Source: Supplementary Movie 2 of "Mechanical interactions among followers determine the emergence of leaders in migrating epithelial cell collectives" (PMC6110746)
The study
The authors grow confluent sheets of MDCK II cells (dog kidney epithelium), free an edge so that the sheet can migrate, and ask how leader cells arise at the wound margin. They define a leader cell as one at the front edge with a large lamellipodium, moving ahead of the other cells, called followers.

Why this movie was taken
Most of the experiments free the edge by lifting off a confinement. Here a confluent monolayer is scratched instead, as a less controlled wound, for comparison. No drug or siRNA is mentioned. The same field is shown twice: phase contrast on the left, GFP channel on the right in greyscale. The cells carry LifeAct, which labels filamentous actin. The printed clock runs from 00:00 to 10:00, probably hours:minutes; the moment of scratching on this clock, the frame interval and the scale are not stated. Movies 2 and 3 share the same description; the file order points to Movie 2.

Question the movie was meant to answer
After a scratch, how do the wound margins and the cells at and behind them behave over time?

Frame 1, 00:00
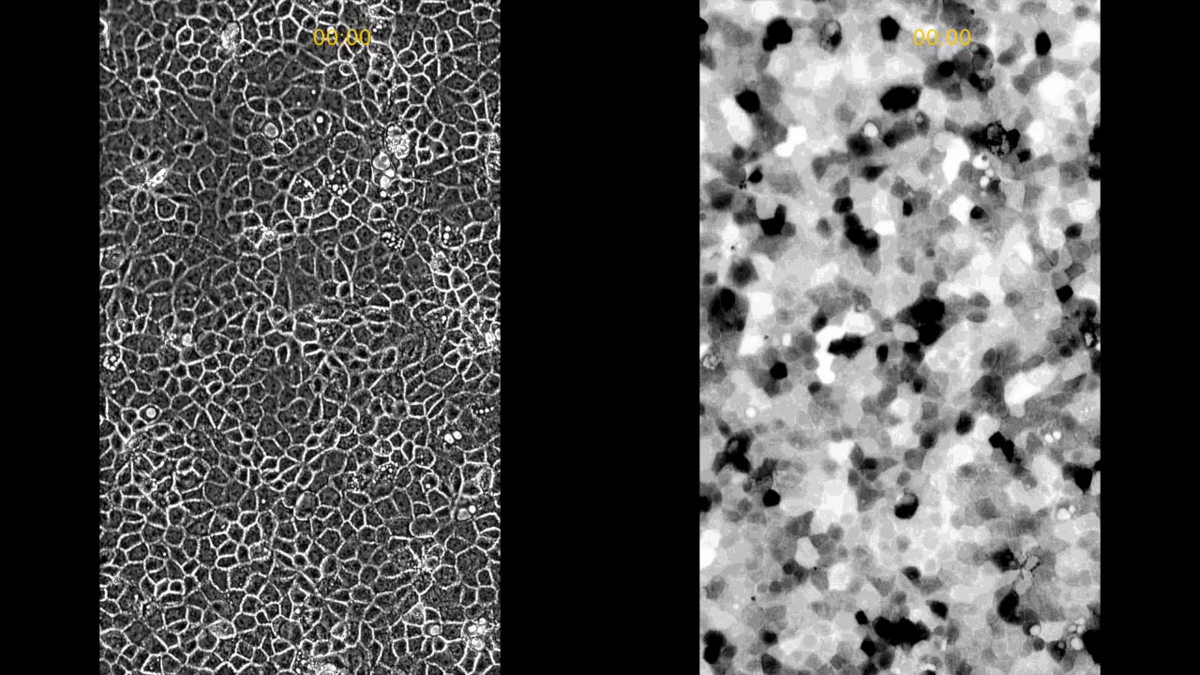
The MDCK II sheet is still an intact, confluent epithelium: at 00:00 the cells meet on all sides as a closed mosaic of polygons with no gap or free edge, so this frame is a pre-scratch baseline. In such epithelia, E-cadherin junctions couple neighbours mechanically through cortical actin and myosin, while integrins hold the cells to the substrate. Contact on every side and crowding normally restrain large outward lamellipodia, and none stands out here, although small cryptic ones beneath neighbours would be missed.

Cell density is fairly even across the field, although individual cells differ in size. Scattered rounded, refractile bodies and vesicle-filled cells are probably dying or extruded cells, part of ordinary turnover in a dense layer.

LifeAct signal differs sharply between adjacent cells and fills whole cell bodies, so it mostly reports how much probe each cell expresses; the greyscale is inverted, so the darkest cells carry the most. The mosaic should help in following individual cells.

The scratch will remove neighbours and free space, and also tear cells, releasing their contents and possibly leaving debris. The test is whether surviving margin cells spread and become leaders, and whether the followers behind them move along.

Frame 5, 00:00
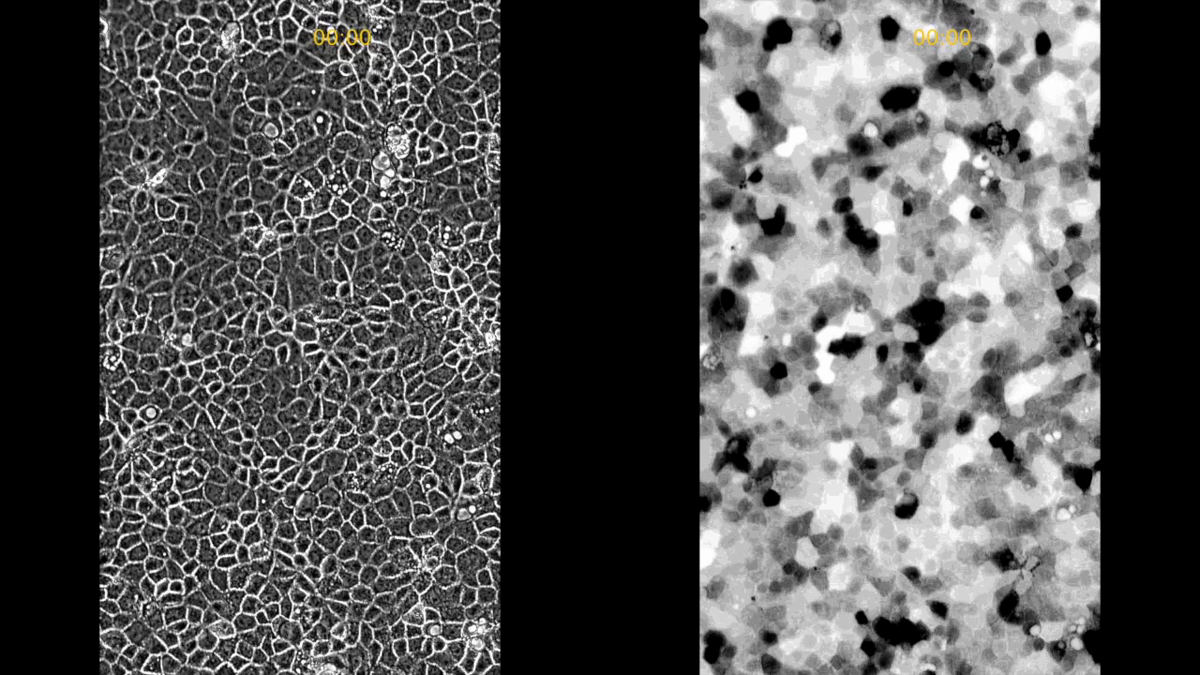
The MDCK sheet has not visibly changed: it is still closed, every cell keeps its neighbours, and the same bright and dark LifeAct cells sit in the same places, with no scratch or free edge yet. Because the clock still reads 00:00, this is probably the same time point held on screen. The stillness therefore does not show that the layer is jammed or its junctions static. Confluent MDCK layers elsewhere usually keep jostling slowly, and how much this one moves before wounding remains unknown.

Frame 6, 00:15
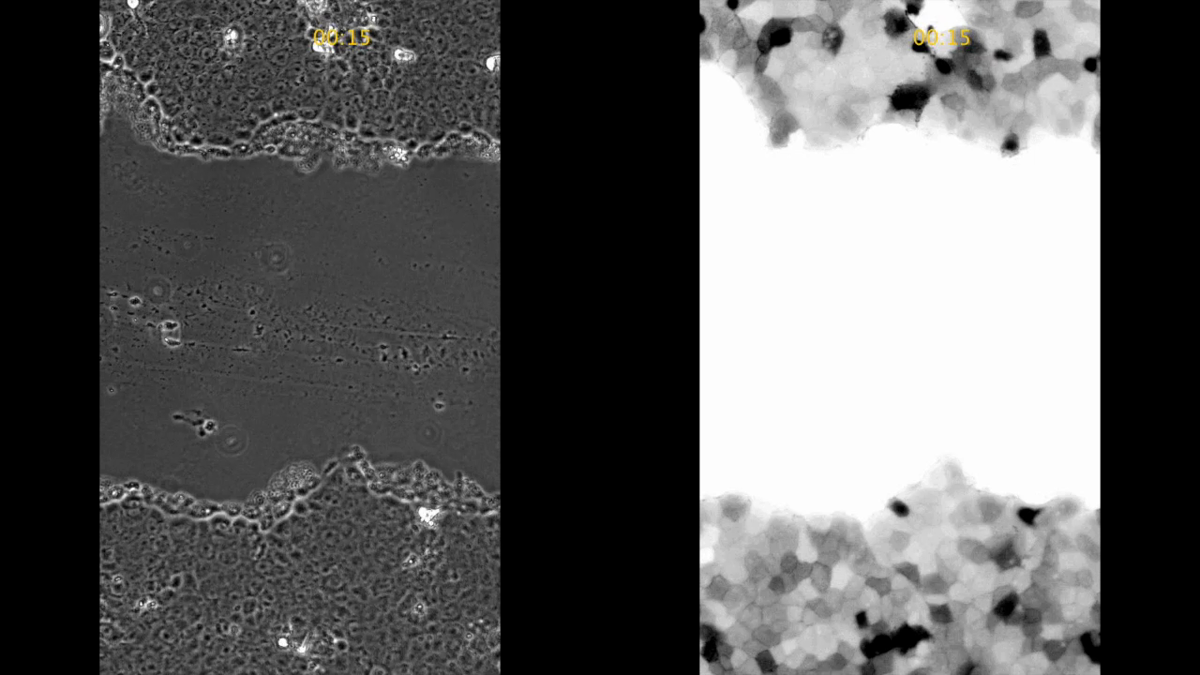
The scratch has torn a broad strip out of the MDCK sheet, so cells along two ragged margins suddenly lack neighbours on one side. Strongly and weakly labelled LifeAct cells can still be matched away from the cut, so the surviving epithelium stayed attached and cohesive. Its weaker phase outlines may just reflect refocusing.

The margins look damaged rather than migratory: a thick, refractile, granular and blebbed fringe lines both, and scraps remain on the scored substrate. Much of this fringe has no detectable LifeAct, and the LifeAct-labelled sheet mostly ends at its inner border. The fringe is therefore probably made of torn, dead cells that have lost their contents, with the living edge just behind it.

No broad, flat lamellipodium is clear. The wedge of cells jutting from the lower margin is more likely an uneven tear than a leader. In other wounded epithelia, lost junctional tension, calcium waves and ATP from broken cells trigger Rac- and ERK-driven spreading, although adding cell lysate slowed epithelial sheets in a damage-free assay (PMC3167843). None of these signals is measured here.

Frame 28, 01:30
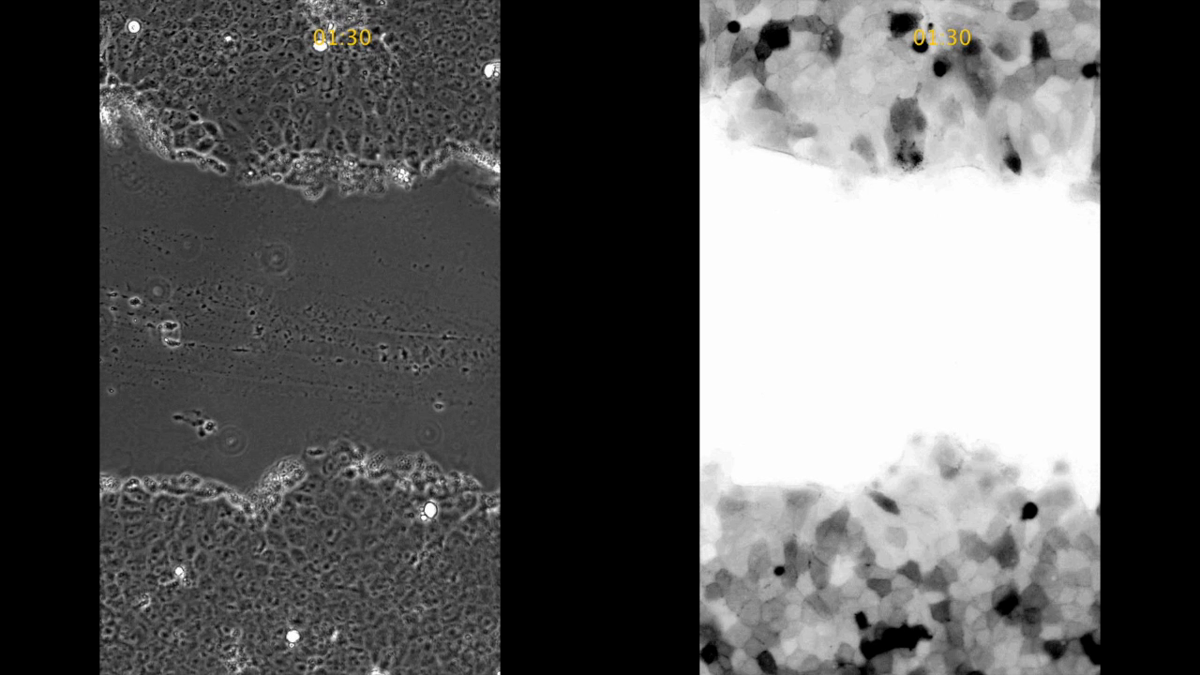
Both margins have begun to close the wound: surviving MDCK cells spread into the free space while still joined to one another. Deeper LifeAct-rich cells barely move, whereas cells in the first few rows stretch toward the gap, most clearly behind the upper margin. So the early advance probably comes mainly from front rows flattening and pulling on neighbours through their junctions, with Rac-driven Arp2/3 actin assembly a likely but unmeasured engine.

The upper margin's central recess fills furthest, by roughly two to three cell widths, smoothing the edge; recesses also fill fastest in shaped MDCK gaps (PMC4510701). A thin LifeAct-rich line borders part of the left flank, which advances less. It suggests a multicellular actin cable, although a ruffled or folded edge could look similar. The lower wedge broadens through several small, faint lobes without a distinct finger, so no clear leader has emerged.

One strongly labelled upper cell spreads and dims, as flattening would produce, while a dense, granular LifeAct mass builds at its gap-facing end. This is probably ruffling at its front, though a dying fragment lying on it is possible. LifeAct-labelled cells now extend among and beyond parts of the dead fringe, especially beside the lower wedge.

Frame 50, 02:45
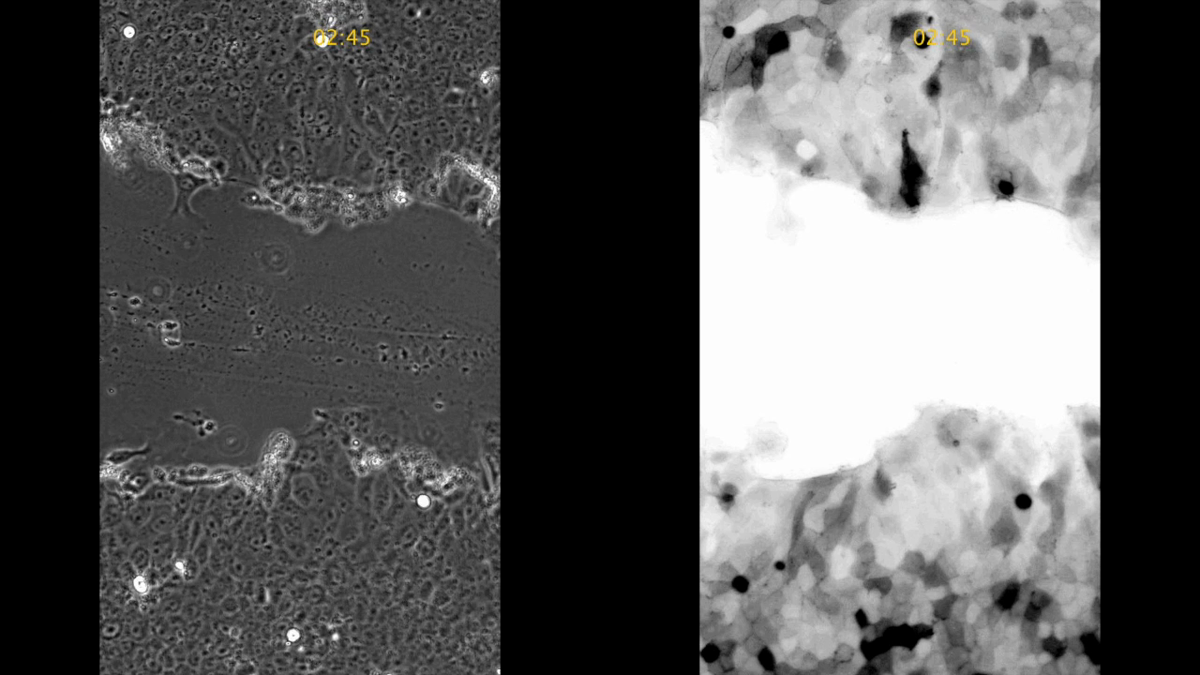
The first leader candidates are emerging. Near the left of the upper margin, one pale cell pushes a thin, faintly LifeAct-labelled front into the gap from about 01:45 to 02:00, and by 02:45 it stands on a narrow stalk ahead of its neighbours. A similar broad, faint fan, already starting at 01:30, grows from the left of the lower margin. Both are probably lamellipodia driven by Arp2/3-nucleated actin gripping fresh substrate.

Between protrusions, the margins form smooth concave arcs with thin LifeAct-rich rims, strengthening the case for multicellular cables under myosin tension. In other MDCK wounds cables predominate in recesses and lamellipodia on bulges, where the cable is weaker (PMC4510701).

Advance is not leader-only: the right ends of both margins push forward furthest, with faint spreading lobes, the lower wedge also advances, and followers several rows back elongate toward the edge, probably transmitting tension through junctions.

The strongly labelled upper cell narrows into an intensely labelled spindle, so its earlier flattening has reversed; contraction or thickening is likely. Its neighbour at the margin rounds up with fine radiating threads, perhaps dying or entering mitosis.

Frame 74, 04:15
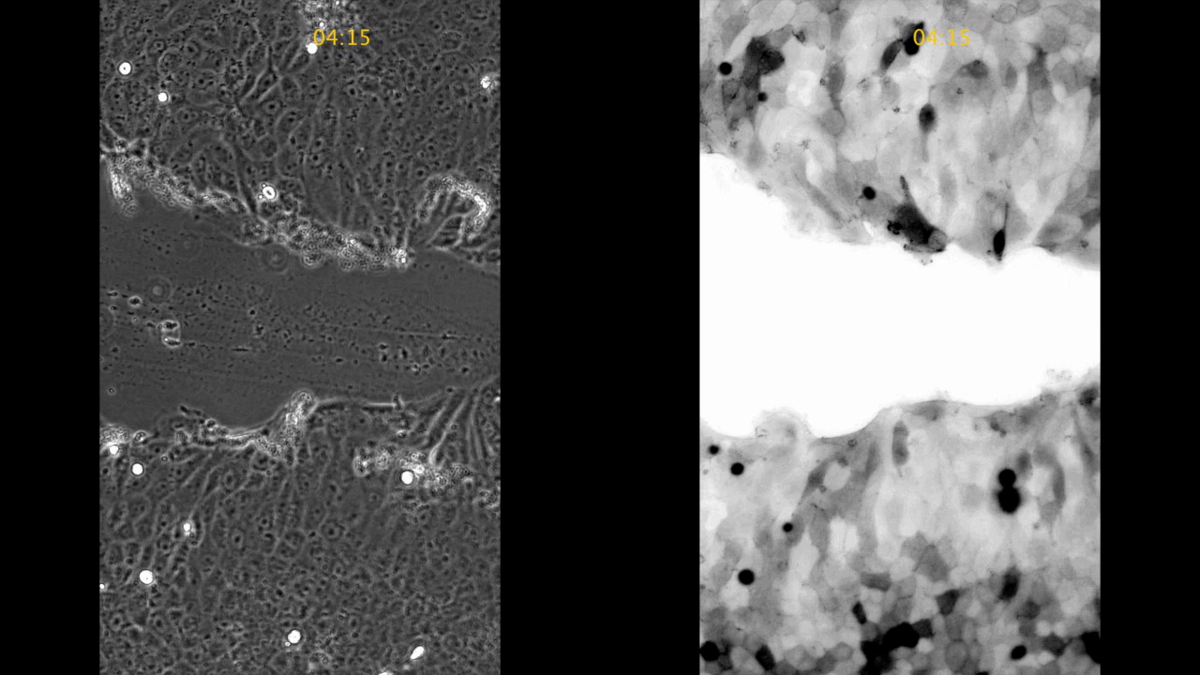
Closure is now mainly collective: the upper leader candidate does not stay ahead. From about 03:15 it turns sideways, sending a pale process along the gap and across the mouth of the concave arc beside it. By 04:00 its tip almost touches the neighbouring bulge, and by 04:15 only a tiny hole remains behind a continuous oblique front. It therefore bridged the recess instead of drawing out a finger. The lower-left fan persists but gains little lead.

The lower margin's rimmed recess fills by about two to three cell widths, whereas the former wedge stops advancing from about 03:15 and straightens behind a continuous LifeAct-rich rim. Bulges in shaped MDCK gaps also wait until recesses catch up (PMC4510701), and a tensioned cable may hold this one back. At the far right, a pale fan opens from about 04:00, and the edge there already leads the stalled rim by more than a cell width.

Followers behind both margins elongate toward the gap over several rows, suggesting that traction and junctional pull reach deeper, whereas the deepest lower cells remain compact and nearly stationary.

The strongly labelled spindle broadens, reaches the edge and forms a dense, ruffled front with a trailing tail, so it was probably polarising, not simply contracting. Its rounded neighbour also elongates with a rear tail, making mitosis less likely.

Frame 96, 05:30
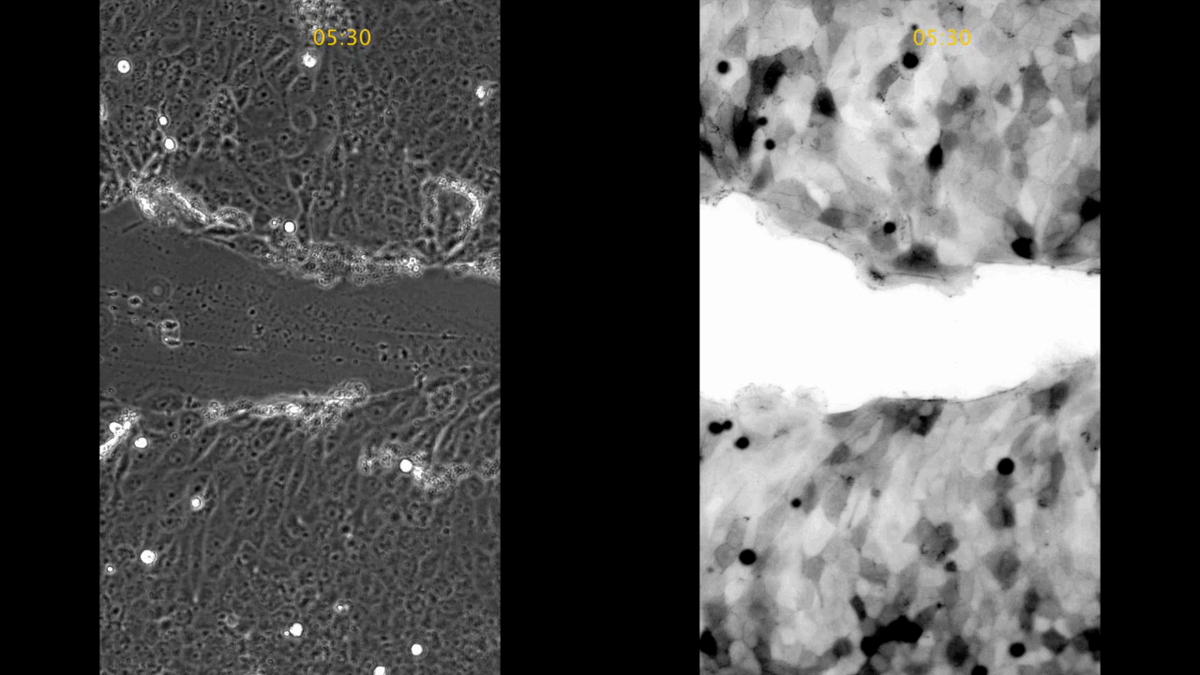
The upper margin now has its clearest leader candidate: the strongly labelled cell turns its dense ruffle into a broad lamellipodium. Folds pile up at its front by 04:45, then a thin, faintly LifeAct-labelled fan opens by 05:00 and widens along the edge. Arp2/3-driven assembly, with adhesions holding what was ruffling, could explain this. Its body spreads and its label weakens as the rear tail thins, consistent with flattening. Followers behind advance with it, so its lead remains short.

The lower margin grows a second leader at its far right. A broad, pale fan spreads ahead of a strongly labelled cell, and by 05:30 this finger stands more than two cell widths ahead of the adjoining smooth, LifeAct-rimmed edge, which has hardly moved since 04:15. Facing it, the upper edge beside the leader's intensely labelled neighbour is nearly straight, thinly LifeAct-lined and almost stalled. Tensioned cables could restrain both stretches.

Elsewhere closure stays collective: the upper-left flank keeps advancing, and cells fill the lower margin's concave arc, levelling it. The lower-left fan expands into several ruffled lobes, so spreading there is probably shared. Lower followers stay elongated toward the wound, while the deepest remain compact.

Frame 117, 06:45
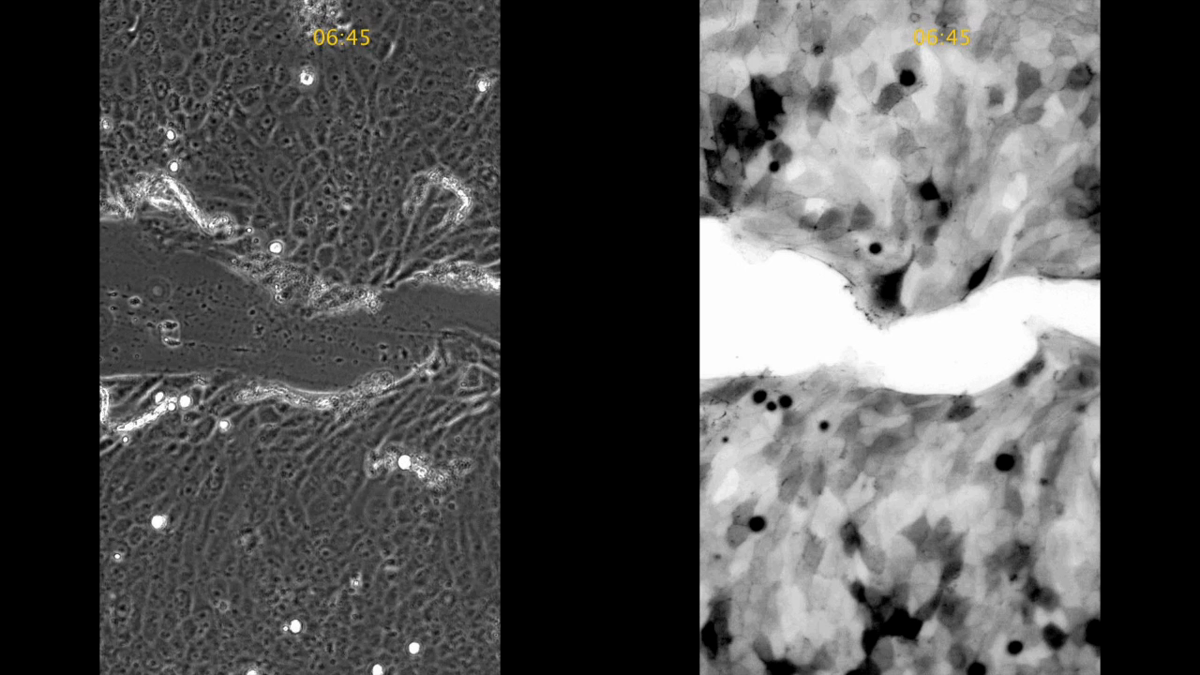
The upper leader candidate draws in its broad lamellipodium but stays at the tip of a collective wedge. The fan narrows sharply between 06:00 and 06:15, leaving a thin skirt edged with small LifeAct-positive dots that persists to 06:45; the dots may be ruffles or retraction remnants. Its body becomes a compact, intensely labelled triangle with a rear tail, suggesting contraction outpacing actin-driven spreading, so its flattening was transient. Paler neighbours meanwhile fill the notch beside it, and its once-stalled neighbour elongates obliquely toward the gap.

The finger at the lower margin's right continues to lead. It keeps a small fan at its front and by 06:45 has a curved, thinly edged tip, with elongated followers converging behind it. The smooth, LifeAct-rimmed bay alongside has advanced far less, so the contour between them deepens. Traction at the tip plus tension along that rim would fit this shape. Opposite the upper wedge, the lower margin also spreads a very faint lamella into the gap.

Two followers near the upper wedge look compact and intensely labelled at 06:30, with paired smaller cells in their places at 06:45: probable divisions that did not visibly break the sheet.

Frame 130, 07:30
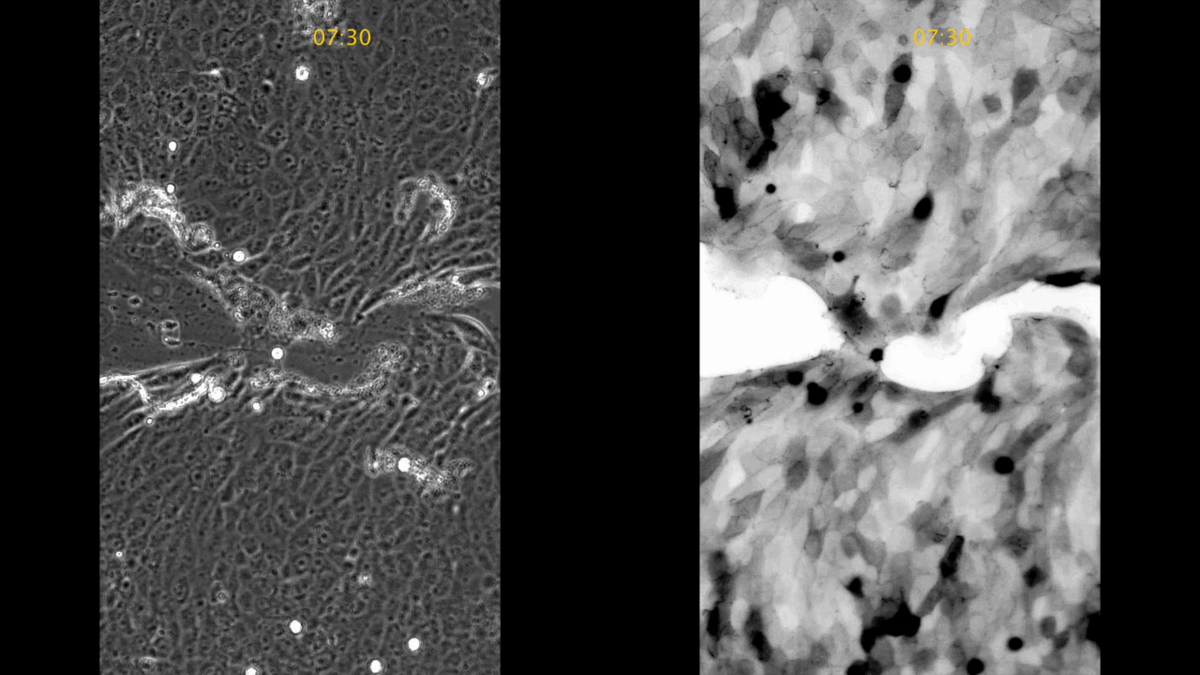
The wound has begun to seal: the upper wedge and lower sheet now meet in a bridge that splits the gap. The upper leader candidate widens its thin skirt into a new lamellipodium by 07:00 and extends it across by 07:15, while a faint peak on the lower margin advances to meet it. The narrowing at 06:15 was therefore a partial retraction within a protrusive cycle. By 07:30 cells fill the narrow neck and the pale fan is no longer distinct, as contact inhibition of protrusion would produce; new E-cadherin junctions are likely but not visible here. A rounded, refractile body sits at the junction, probably a loose dead cell.

Sealing is not this cell's work alone. Beside the bridge, the upper margin opens another pale fan by 07:30, and the lower-right finger broadens with ruffled lobes while elongated followers move up behind it. The two sheets do not close straight across: cells behind the upper margin also slide one way along the gap and those behind the lower margin the other. The bay between keeps a smooth lower rim, consistent with cable tension alongside crawling, although constriction is not separable from spreading.

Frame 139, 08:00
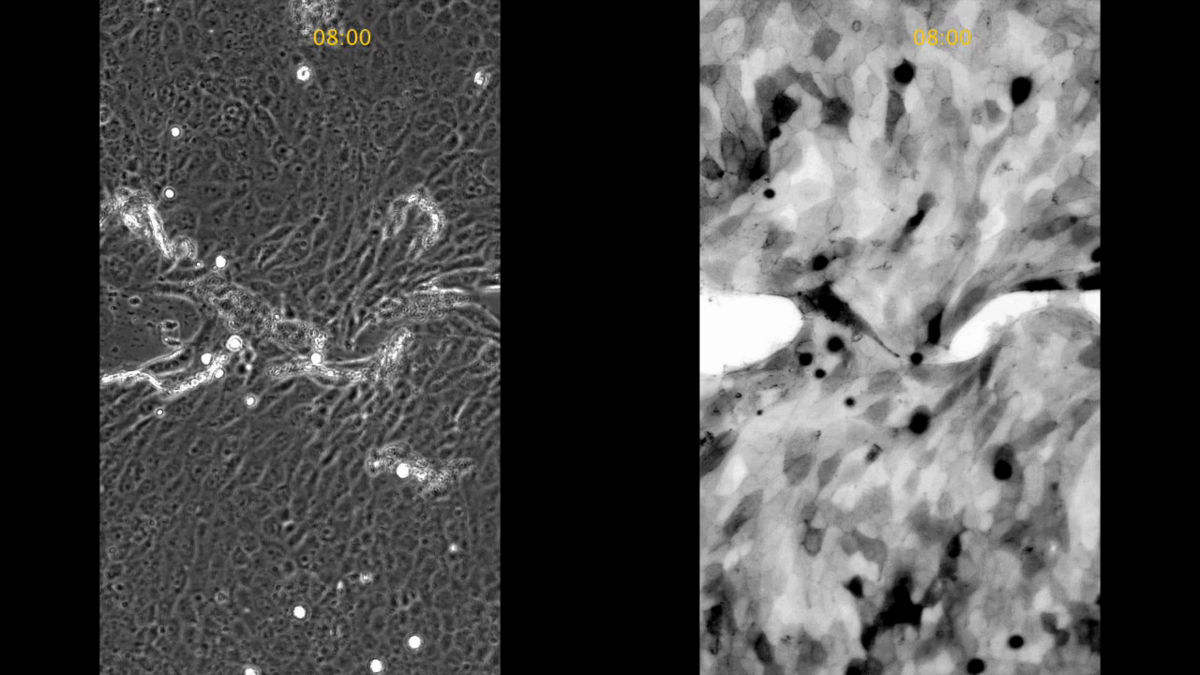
The bridge is widening in both directions as the sheet zips shut from the contact point. The pale-labelled upper cells that had just opened a fan spread across most of the central bay by 07:45. By 08:00 they have joined the lower margin beside the bridge, but a thin crescent of free space, partly covered by a pale lamella, still runs on between the lower finger and the upper margin. Closure here is quick, probably because crawling margins from both sides meet in a narrow gap.

The former leader candidate no longer leads: it narrows into an intensely labelled spindle across the bridge, its long process pointing toward the closing bay. Loss of free edge and tension from flanking cells could explain this, though active retraction is possible.

The left gap shrinks because its upper margin advances about two cell widths while the lower one stays almost still, and because its rounded end retreats from the bridge by a similar distance. That end has a smooth LifeAct-lined rim, consistent with cable tension. A rounded body sat alone in the bay at 07:45 and ends at the new seam, supporting loose debris swept along by closure.

